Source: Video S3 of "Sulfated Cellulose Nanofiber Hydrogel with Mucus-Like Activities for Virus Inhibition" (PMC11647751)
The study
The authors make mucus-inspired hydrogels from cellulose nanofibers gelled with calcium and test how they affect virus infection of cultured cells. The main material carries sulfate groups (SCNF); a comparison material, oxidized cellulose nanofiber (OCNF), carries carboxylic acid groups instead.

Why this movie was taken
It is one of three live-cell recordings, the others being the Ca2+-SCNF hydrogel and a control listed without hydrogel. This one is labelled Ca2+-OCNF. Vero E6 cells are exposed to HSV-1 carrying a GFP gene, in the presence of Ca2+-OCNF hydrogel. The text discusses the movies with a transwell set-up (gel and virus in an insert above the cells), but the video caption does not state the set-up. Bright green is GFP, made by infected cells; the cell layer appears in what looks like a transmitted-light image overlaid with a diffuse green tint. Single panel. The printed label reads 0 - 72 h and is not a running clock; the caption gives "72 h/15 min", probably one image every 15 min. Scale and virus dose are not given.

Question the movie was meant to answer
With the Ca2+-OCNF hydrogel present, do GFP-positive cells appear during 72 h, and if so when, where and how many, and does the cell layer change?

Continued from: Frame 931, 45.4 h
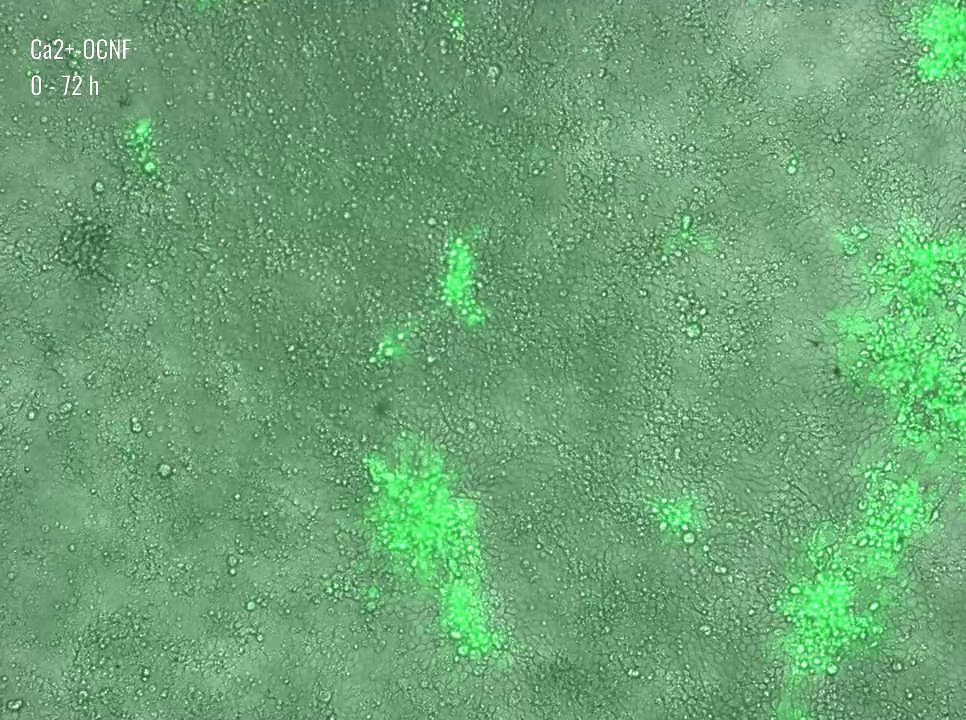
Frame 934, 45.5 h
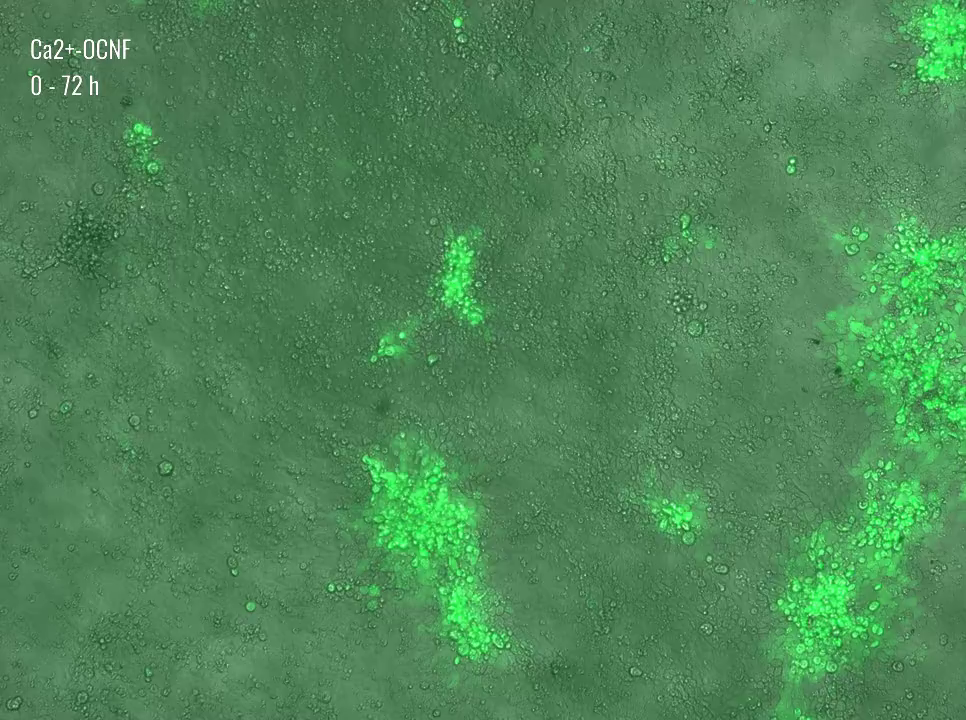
The infection does not visibly advance in these few minutes. The whole sheet darkens, its borders soften and the rounded cells gain crisp dark rims in a single image, and the parallel SCNF and no-gel recordings change at the same moment, so this is an adjustment of focus and lighting rather than lost junctions. The foci keep nearly the same extent, and the apparent brightening of single cells is no evidence of new viral expression.

The new setting shows the infected tissue better. Many GFP-positive cells become crisp as the flat sheet blurs, so they may sit higher, as expected when cells round up and lift while still held together, although the changed lighting makes this uncertain. They remain individually outlined through much of the joined plaques, again arguing against extensive fusion. Along the arched plaque's inward edge, broad, weakly GFP-positive cells lie outside the rounded ones, supporting expression before rounding. The small focus between the central and lower-corner foci still contains angular and elongated cells, so its rounding is only partial.

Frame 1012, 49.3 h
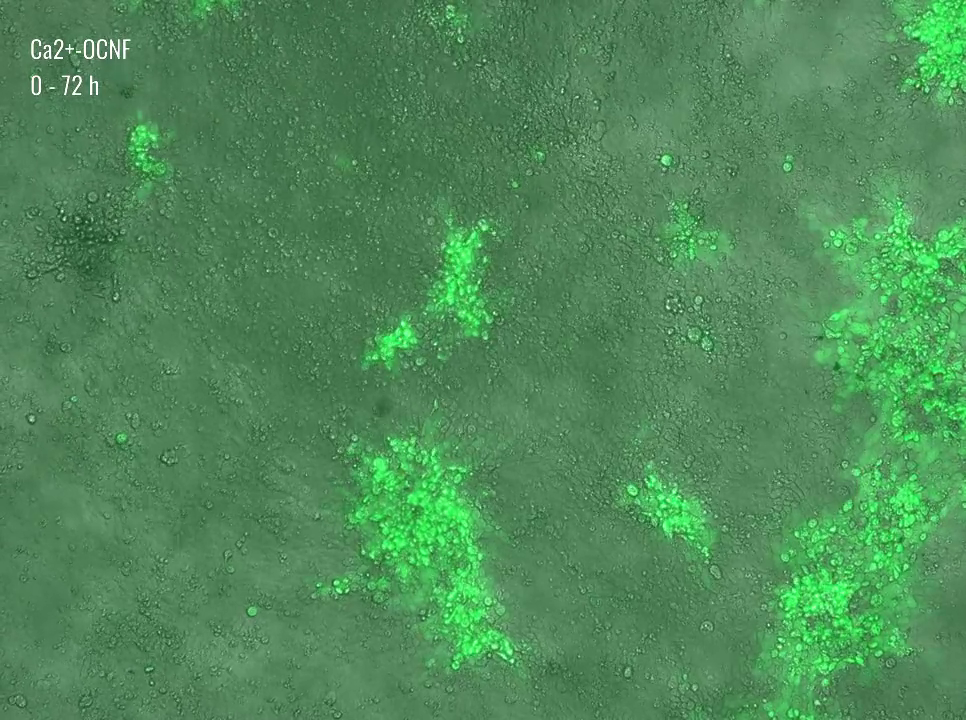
HSV-1 spread is closing the gap between the arched plaque and the patch below it. Broad, weakly GFP-positive cells brighten there from about 47 h and form a continuous band by 48-49 h. They remain flat and partly elongated while the older cells on either side are round, again placing viral expression before rounding.

Small foci are now growing quickly too. The one between the central and lower-corner plaques nearly doubles its GFP-positive area and extends at both ends, with flat edge cells giving way to more distinct round ones. The mid-sheet cluster and its companion thicken until they almost meet, and satellite cells beside the central plaque multiply, probably through infection of neighbours. The upper-corner site gains more than half its area again and sends out a faint tail. Two small foci also strengthen at the margin of the field, beyond the mid-sheet cluster and the upper-corner site.

Darker spaces spread within the arched plaque, suggesting contraction, GFP leakage or detachment behind its front. A bright isolated sphere appears late above the sparse upper site; it may have drifted in, so it is not secure evidence of new infection. Most of the sheet remains GFP-negative and attached.

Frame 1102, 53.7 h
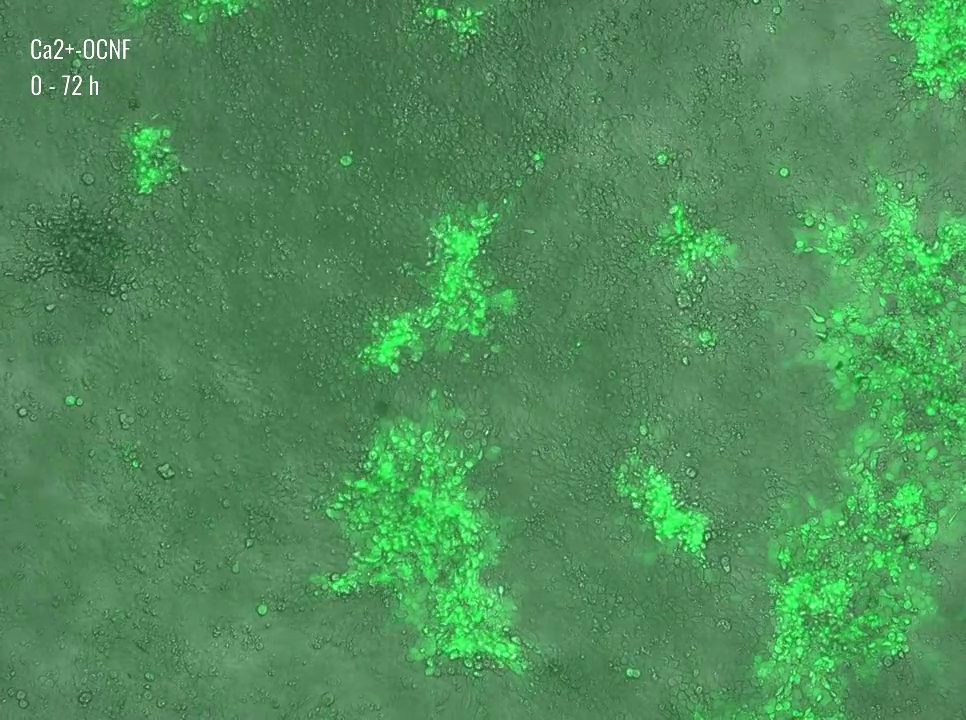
HSV-1 now joins the smaller foci too, while the oldest large plaque stops gaining ground. The mid-sheet cluster and its companion become continuous by about 53 h as cells between them switch on GFP. From about 51 h, a broad, smooth GFP-positive patch also strengthens on the cluster's outer flank. It is probably a few flat, newly expressing neighbours, though a small fused cell cannot be excluded.

The central plaque widens and takes in its satellite cells. Slender GFP-positive cells project from its upper edge, probably retracting before they round. The arched plaque still gains flat cells at its inward edge, but its total GFP-positive area levels off from about 51 h, so loss inside it now balances gain. The upper-corner site's faint tail becomes a compact cluster, and the two foci at the field margin enlarge several-fold. Below the sparse upper site, round cells previously without GFP gain weak signal after about 52 h, so some were probably infected late.

In the small focus between plaques, the cells at one end spread apart and look paler after about 52 h, while weakly positive cells appear just beyond them; this could be detachment or simply the front moving outward. Most of the sheet remains attached and GFP-negative.

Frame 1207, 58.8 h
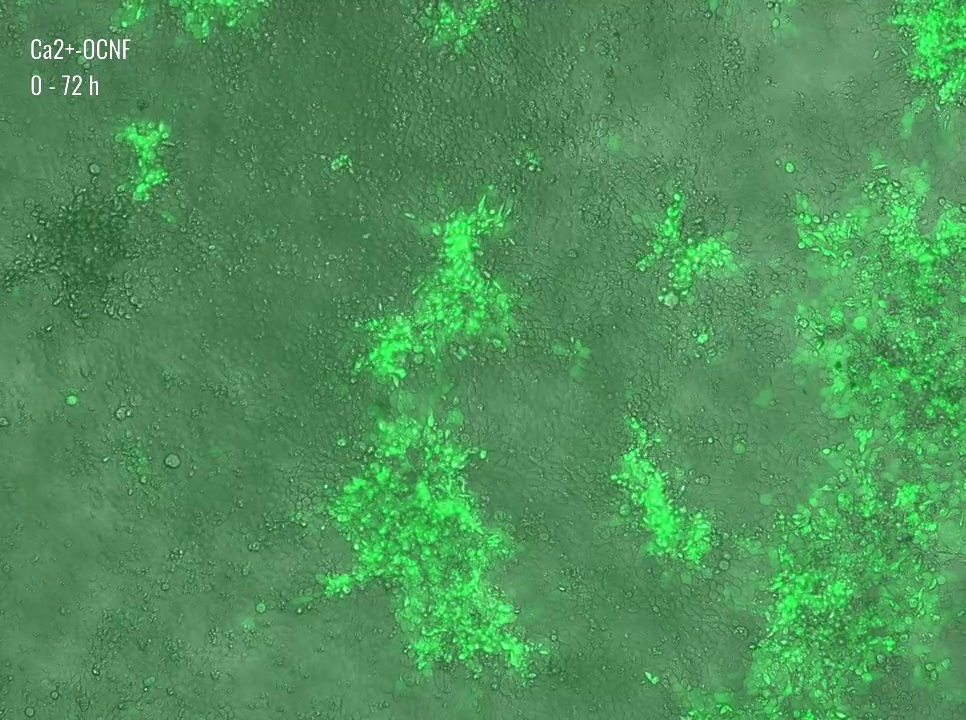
HSV-1 continues its local spread while seeding a few small new sites. Between the mid-sheet cluster and the small inter-plaque focus, weak GFP appears in flat, elongated cells from about 55-56 h and strengthens by 58 h, around a tiny bright body already present at 53.7 h. That body may be the remnant of an earlier infected cell, or released virus may have landed there.

The smooth patch on the mid-sheet cluster's flank resolves into separate cells by about 57 h, making fusion there less likely. Weakly positive cells also begin to narrow the gap to the central plaque. The small inter-plaque focus regains signal at its loosened end and lengthens beyond it, so infection is progressing there rather than failing. The two foci at the field margin go on widening.

The arched plaque's inward edge gains flat positive cells, but its interior becomes darker and more granular and its total GFP-positive area now falls by nearly a tenth, probably through GFP leakage and detachment. The bright sphere above the sparse upper site disappears, supporting a loose, drifting cell. Most of the sheet stays attached and GFP-negative.

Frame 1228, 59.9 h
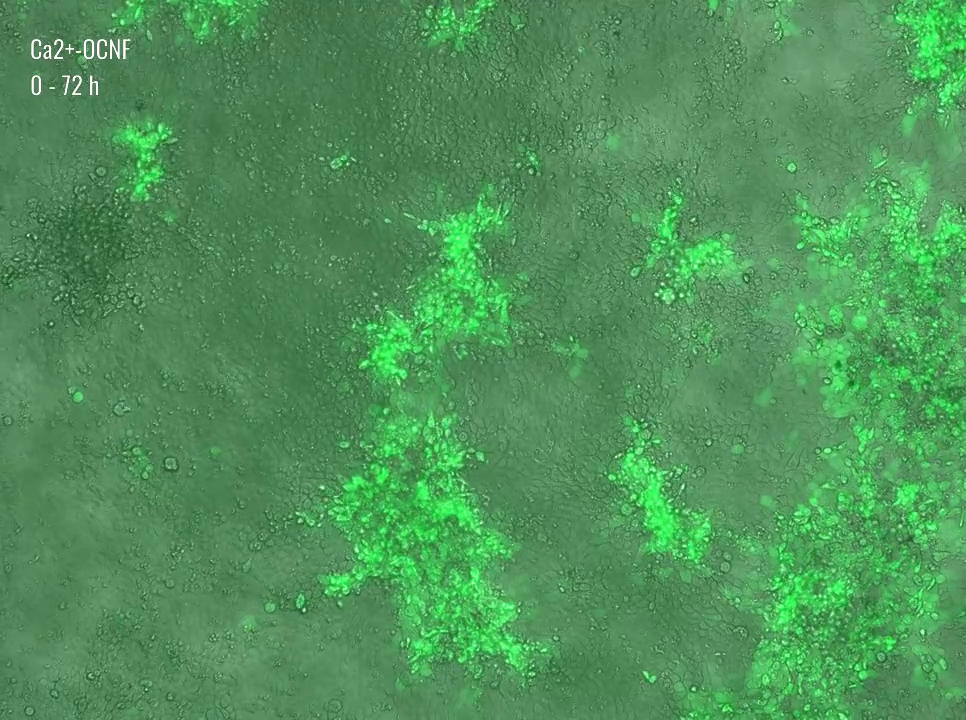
HSV-1 does not visibly widen its plaques over this hour, which fits a front that moves in steps: each new ring of neighbours needs hours to replicate the virus and build up GFP. The mid-sheet, central and arched plaques keep nearly the same edges. The flat, weakly positive cells between the mid-sheet and central plaques, and those toward the small inter-plaque focus, neither brighten clearly nor round up.

Loss is easier to see than gain. Below the branched cluster beside the arched plaque, a bright, rounded infected cell stays intact until about 59.7 h, then in the next image is gone, leaving faint, granular material spread over its site. The speed suggests membrane rupture or detachment rather than slow GFP decay, and cells close by stay sharp, so a change of focus is unlikely to explain it. At the tip of the central plaque's side arm, an elongated cell seems to become more compact and brighter, probably by retracting. Some isolated round cells elsewhere shift slightly, as loosely attached cells would, while most of the sheet remains GFP-negative and attached.

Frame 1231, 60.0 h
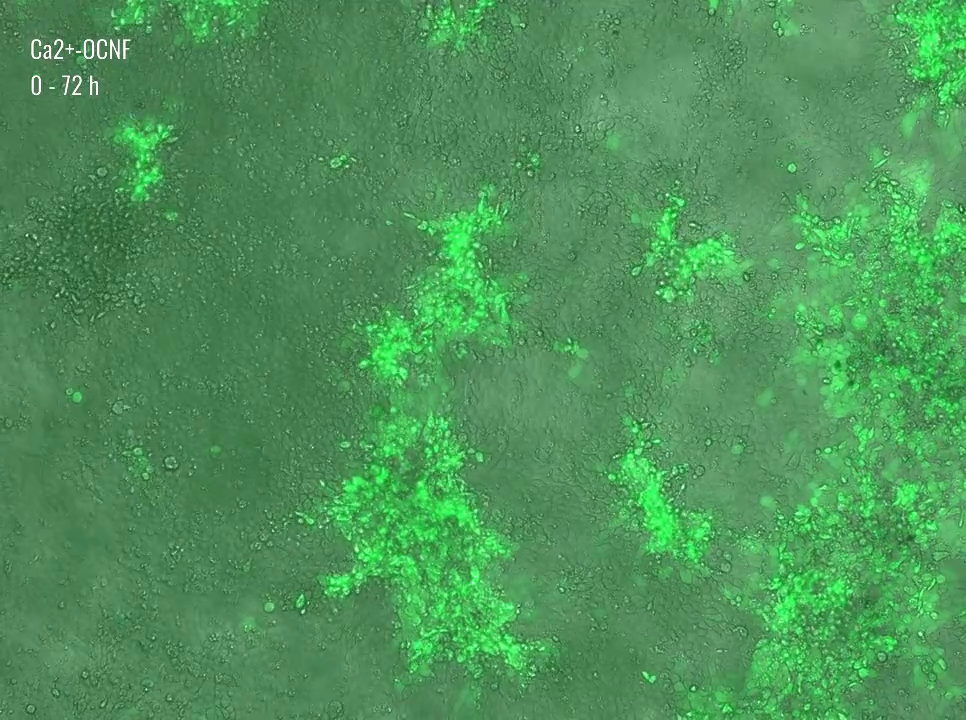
The infection does not visibly advance in these few minutes, far too short for newly infected Vero cells to make and mature detectable GFP. The mid-sheet, central and arched plaques keep the same edges. The two flat, weakly GFP-positive cells between the mid-sheet cluster and the small inter-plaque focus stay broad and equally faint, so their rounding has not begun, although the slender positive cell beside them draws in and brightens a little.

Rounded cells in the plaques and fine borders across the sheet stay as sharp as before. A slight rise in diffuse background over the whole sheet is too even to be new GFP in particular cells.

The granular material below the branched cluster, left where an infected cell collapsed, keeps losing its remaining GFP while its surroundings stay in focus. That continues to favour rupture or detachment over a cell merely leaving the focal plane. Most of the sheet remains GFP-negative and attached.

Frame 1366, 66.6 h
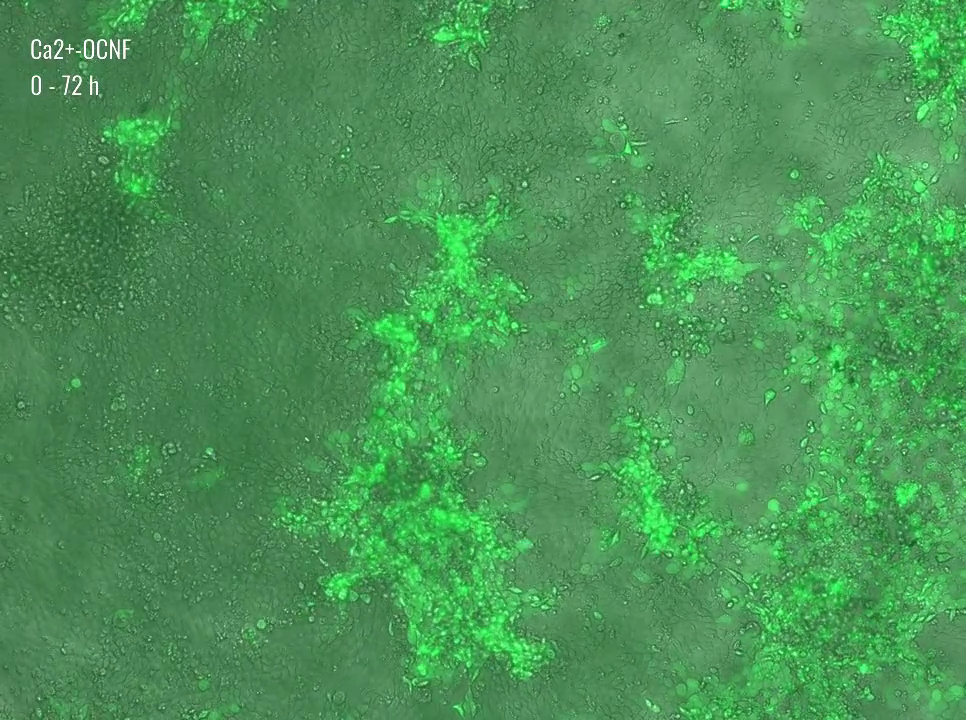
HSV-1 now joins the mid-sheet cluster to the central plaque, while the large joined plaque around the arched focus starts to lose more GFP than it gains. The weakly GFP-positive cells between the mid-sheet and central plaques brighten from about 62 h and form a continuous bridge by 64-65 h. Many then show as separate round cells, so successive infection of neighbours explains the join better than fusion. The central plaque also spreads along its outer flank, away from the arched plaque, and slender positive cells reach out from the top of the mid-sheet cluster.

A faint spot above the branched cluster grows into a small group of spindly positive cells, and weak GFP appears in a few cells on the less infected side, so new foci are still starting late.

The area of clear GFP in the joined plaque falls by about a fifth and its interior turns dark and granular, probably through GFP leakage and detachment. One arm of the branched cluster dims, the small inter-plaque focus loosens, and the upper-corner site's lower part dims. Of the two flat cells between the mid-sheet and inter-plaque foci, one draws in within the first hour, but the other stays broad throughout, as does a large positive cell below the branched cluster, so rounding can lag expression by many hours. Large areas remain GFP-negative and attached.

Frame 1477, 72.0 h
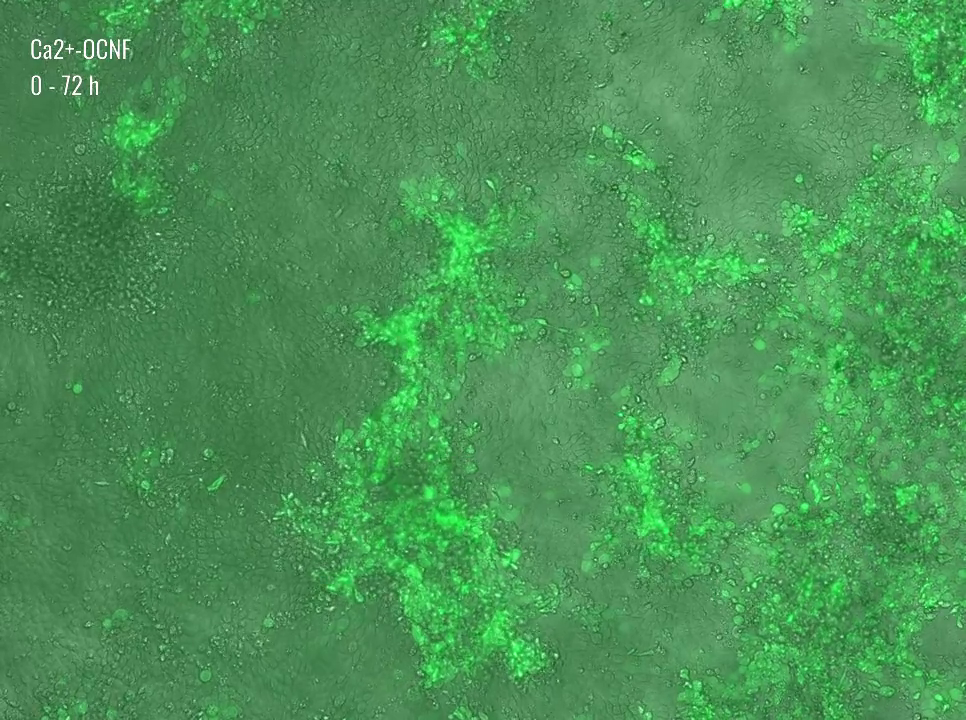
HSV-1 ends the recording still reaching new cells at plaque edges, but infected tissue now loses GFP faster than new cells gain it. The joined plaque around the arched focus loses more than a quarter of its remaining area of clear GFP, and the central plaque's dark core and the small inter-plaque focus also dim or become more granular, consistent with GFP leakage or detachment. The bridge to the central plaque loses signal along one flank and becomes drawn-out and fibrous from about 69-70 h, probably as contracting cells pull on weakened attachments.

Gain continues at the margins. Above the branched cluster, the spindly infected cells shorten and brighten, and newly positive cells extend toward the cluster as a broken chain. Between the mid-sheet and branched clusters, a few more cells gain GFP. The faint patch atop the mid-sheet cluster resolves into separate cells, and a loose arc of flat positive cells strengthens from the upper-corner site toward the focus at the field margin. On the less infected side, a broad, faint cell narrows into a bright spindle, probably retracting.

Much of the sheet stays attached and GFP-negative at 72 h. The OCNF gel therefore did not prevent infection or spread; whether it slowed them requires the no-gel control.

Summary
HSV-1 enters Vero E6 cells, which then make GFP from the viral genome, so GFP marks expression hours after entry. The sheet starts confluent and GFP-negative. One faint cell appears by 7.3 h, and about thirty scattered, mostly single sites are positive by 16.4 h. Many then fade; from about 15-21 h others become multicellular foci, probably by infecting neighbours. Infection advances mainly at their edges: flat cells gain GFP, then many round up as the next neighbours switch on, though some stay flat for hours. Plaques merge from about 41-42 h, smaller foci join by 53 h, and the mid-sheet and central plaques connect by 64-65 h. New sites keep starting late. Separate cells remain visible in most plaques, so extensive fusion is unlikely. Older interiors darken and become granular, probably as cells contract, leak GFP or detach; the arched plaque stops growing at about 51 h and has lost more than half its area of clear GFP by 72 h. GFP-positive area in the field peaks at about 27% near 66 h, then slips to 25% despite continuing edge spread. Vero E6 cells lack type I interferon genes, which probably helps spread, though they can make interferon lambda (PMC2887373). Much of the sheet remains GFP-negative and attached.

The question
Yes: GFP-positive cells appear with the OCNF gel present, faintly at 7.3 h and unmistakably by 16.4 h; the movie's own caption marks infected cells only from about 17 h. They begin scattered; roughly twenty sites, mostly small, remain at 26.8 h, then large plaques build up on one side and through the middle, with smaller ones at the field margin (42.0, 58.8 and 72.0 h). The cell layer rounds up and deteriorates within plaques, while much of the rest stays continuous. The movie answers whether, when and where clearly, but how many only approximately, because clustered cells cannot be counted reliably. In the paper's no-gel recording, GFP also first appears at about 6.7 h and covers a similar area at 25 h, so the OCNF gel gives no clear delay in onset. Later that field is ahead (about 24% against 12% at 45 h), a hint of slower spread here, but with one field each and an unstated dose it is no proof. How virus reached the cells also stays open.

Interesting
1. A dark, granular patch of packed round cells on the less infected side starts as a small clump by 38 h and grows about fourfold from 42.0 to 72.0 h with almost no GFP. It could be non-viral death, settled debris, or infection by virus that lost GFP expression. Its growth is clear; its cause is unknown. Staining for an HSV-1 antigen and a death dye, with uninfected wells alongside, would separate these.

2. Many early single positive cells fade without founding a plaque; the very first one peaks at about 10.5 h and is nearly gone by 22 h. Some infections may be abortive, or cells may detach before passing virus on. I am fairly sure of the fading, not the reason. Single-cell tracking with a membrane-integrity dye and late-gene reporter would test this.

3. GFP-negative cells stretch toward plaques before the front reaches them. Contracting infected cells probably pull on them, though migration is possible, and the tension might guide spread. I am moderately sure of the alignment. Traction-force imaging and mild myosin inhibition, checked for effects on viral entry and replication, would test the idea.

